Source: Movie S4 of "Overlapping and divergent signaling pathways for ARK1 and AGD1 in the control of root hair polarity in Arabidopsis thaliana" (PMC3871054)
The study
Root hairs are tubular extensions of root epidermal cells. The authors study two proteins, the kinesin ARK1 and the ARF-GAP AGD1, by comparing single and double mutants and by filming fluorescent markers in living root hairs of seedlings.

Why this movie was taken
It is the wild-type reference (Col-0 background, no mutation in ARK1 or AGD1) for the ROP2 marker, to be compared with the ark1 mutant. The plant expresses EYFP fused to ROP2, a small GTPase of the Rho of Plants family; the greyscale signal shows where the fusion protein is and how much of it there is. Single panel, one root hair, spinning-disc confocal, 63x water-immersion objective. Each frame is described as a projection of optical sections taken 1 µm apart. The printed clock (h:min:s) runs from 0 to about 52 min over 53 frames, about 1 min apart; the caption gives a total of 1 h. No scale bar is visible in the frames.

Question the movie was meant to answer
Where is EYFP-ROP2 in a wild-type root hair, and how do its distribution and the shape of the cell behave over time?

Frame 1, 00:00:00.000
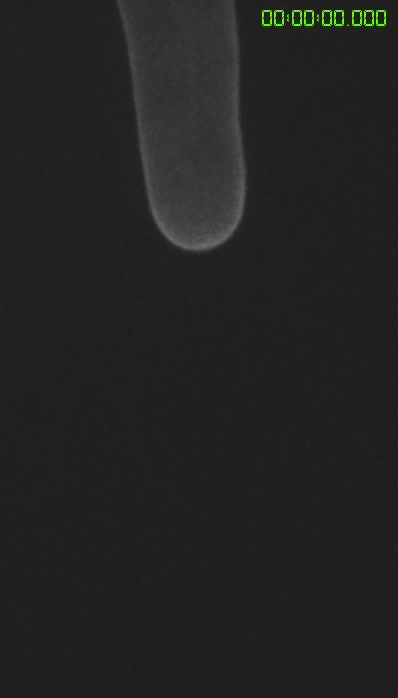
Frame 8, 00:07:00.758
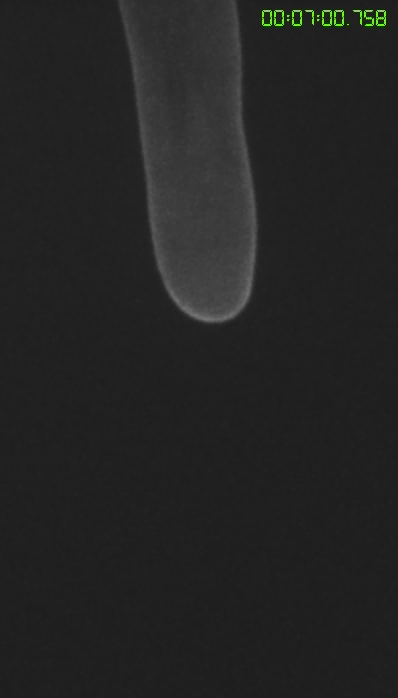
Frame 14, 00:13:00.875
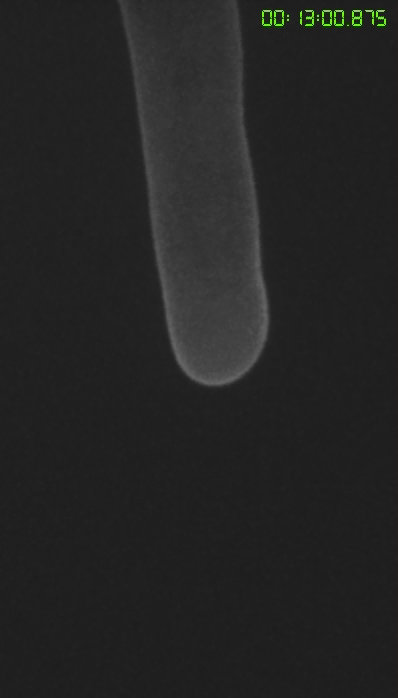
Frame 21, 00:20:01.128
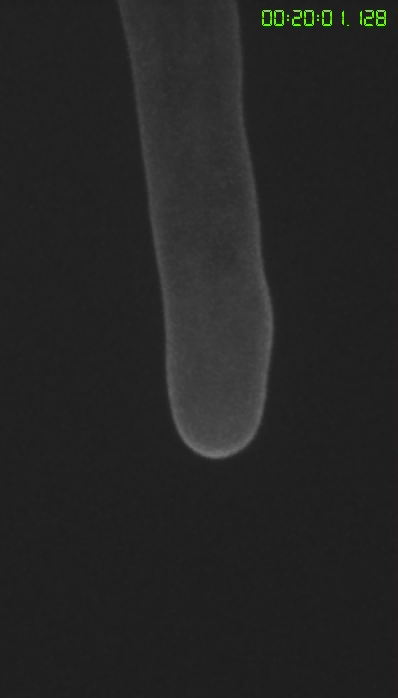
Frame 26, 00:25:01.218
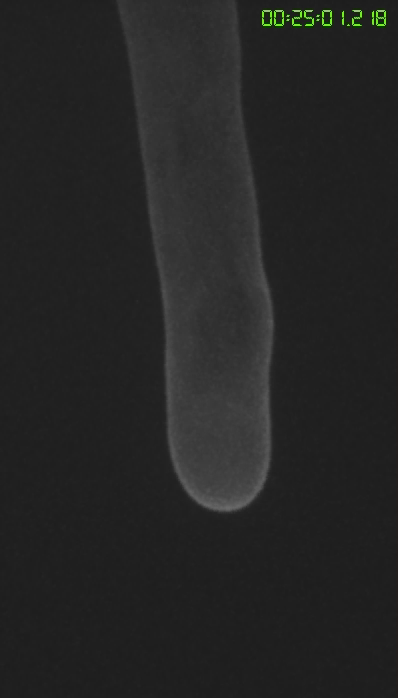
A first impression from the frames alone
The EYFP-ROP2 cap may lean to the new growth side before the dome shape switches. Seen: around 8-10 min the dome still bulges toward the shoulder side, but the bright rim already extends along the opposite lower flank. That flank fills out from about 11 min and clearly by 14-16 min. The lean is obvious at 14 min and evens out as the dome becomes symmetric by about 17 min. My notes treated marker and shape as simultaneous, but this order allows a lead of one to a few minutes. Established from other work: ROP2 helps specify the growth site. Inference: a wandering ROP2 domain could set the next heading and be recentred by feedback. It is one event sampled once a minute, and dome tilt could brighten one rim in projection.

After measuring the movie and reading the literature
Root hair wobbles; marker lead is not shown
One normal root hair swings gently from side to side as it grows, and its ROP2 marker leans to the new side before the tip changes shape in one swing, but local growth also moves before shape and, counted over all swings, the marker leads growth about as often as it lags.

The deciding count goes against the proposed lead. In this single wild-type hair the growth asymmetry of the dome crosses its mean 8 times; the ROP2 cap crosses earlier in 3, later in 3 and together in 2, a mean lead near zero. Among the 4 larger turns it leads in 3 by rim peak, but in only 2 by either other rim measure, and one turn clearly lags. Two tests the claim needs cannot be run: a uniform membrane reference (or the z-stacks), and a second wild-type ROP2 hair.

What is seen is a gentle wobble. After correction for shank drift, the fastest-growing sector swings right (frame 7), left (14), right (26) and left (31), leaving a shallow shoulder in the shank. In the first left swing the rim leans left at frames 10-13 while, at frames 10-11, the dome still bulges right. This lean is the strongest in the movie by two profile-based measures, but is unremarkable in a third, raw-pixel measure (rank 19 of 39). Frame 9 shows no clear lean, and the described timing at 14-17 min is not borne out.

The reader compared marker with shape. Shape accumulates growth, so growth must move first, and it does, by about a minute (r=0.94). Anything that moves with growth will appear to lead shape. Against growth itself, correlations of 0.09-0.52 do not beat surrogate data (p=0.11-0.85), and the marker adds nothing to forecasts of growth. The raw measure gives lags from -1 to +2 min with an interval of -2 to +4. Simulated leads show that one-minute sampling cannot separate zero from one minute.

In the ark1 ROP2 movie, cap shifts are plain, but no lead over growth appears with or without neck registration; that outline is imperfect and the hair is swelling. In-plane curvature does not readily explain the bright rim, but tilt out of the plane remains open, and rim brightness partly follows interior brightness (r=0.49).

The idea is known. The source reports ROP2 shifting before turns in wavy ark1 hairs and contrasts this with wild type; active ROP1 shifts before pollen tubes turn. Cause and mechanism are untested here. What remains is a small, measured wobble in one wild-type hair with a loosely accompanying marker, and no evidence for which comes first.

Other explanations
(a) ROP2 truly leads and sets the next heading. For: rim peak leads in 3 of the 4 larger turns; known in ark1 hairs and pollen tubes. Against: 3 lead, 3 lag, 2 tie of 8 crossings; 1 of 4 larger turns lags by 1.6-2.4 min; surrogate p=0.11-0.85; no forecast gain; measure-dependent lag; no lead in S5. About 15%.
(b) Optical: dome tilt, projection, uneven depth. For: standing left bias; rim peak follows interior brightness at lag 0 (r=0.49); the lean of frames 10-13 is absent from raw rim ranking. Against: the rim is brighter on the less curved side at frames 10-11, and cap against curvature at lag 0 is r=0.03 to 0.18 in the profile measures, though 0.19-0.41 for raw rim. The decisive test, a uniform membrane marker or the z-stacks, cannot be run here. About 15% as the whole explanation.
(c) Decode, drift, bleaching, saturation: in sampled event frames rim values reach about 118 of 255, no repeated frames in 1-20, drift corrected, within-frame ratios. Unlikely.

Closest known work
PMC3871054 (opened, the source): ROP2 shift before turning in a wavy ark1 hair. Same marker and organ; differs in genotype, turn size, no lag measured.
PMC5698331 (opened passages): active ROP1 shifts toward a guidance signal before pollen tubes turn, with a model; it cites earlier work on redistribution to future growth sites. Same principle; differs in cell, active-ROP reporter, guided turns.
PMC7504304 (not opened; search abstract): K+ oscillation leads growth in root hairs by cross-correlation; different signal, axial growth.
Yoo et al. 2012 (agd1), cited by the source, was not found in the searches and not read.
Left as new: only the measured small wobble of one wild-type hair, with the marker in no consistent order relative to growth.

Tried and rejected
Thresholded cap centroid: swings to -39 deg, too baseline-sensitive. Raw-pixel rim-minus-interior ('ex'): empty bins, discarded. First ark1 outline failed on dim frames, repaired in a check. In S5 the cap swings visibly (about -38 deg at frames 16-17, +35 deg at 44), so the rim measure detects visible shifts; this validates the rim measure, not the lag. Cap against growth there: r at lag 0 is 0.10 raw and -0.22 detrended. After neck registration the best r at lags 0 to +6 is 0.07 raw and 0.04 detrended, with stronger negative values (-0.47) where growth precedes cap; some frames have failed neck positions (22, 49, 52), so this is weak evidence. A check crashed on an index and was rerun as a check. My first version counted only 3 turns (2 leads, 1 lag) and was too favourable; the full count replaces it.

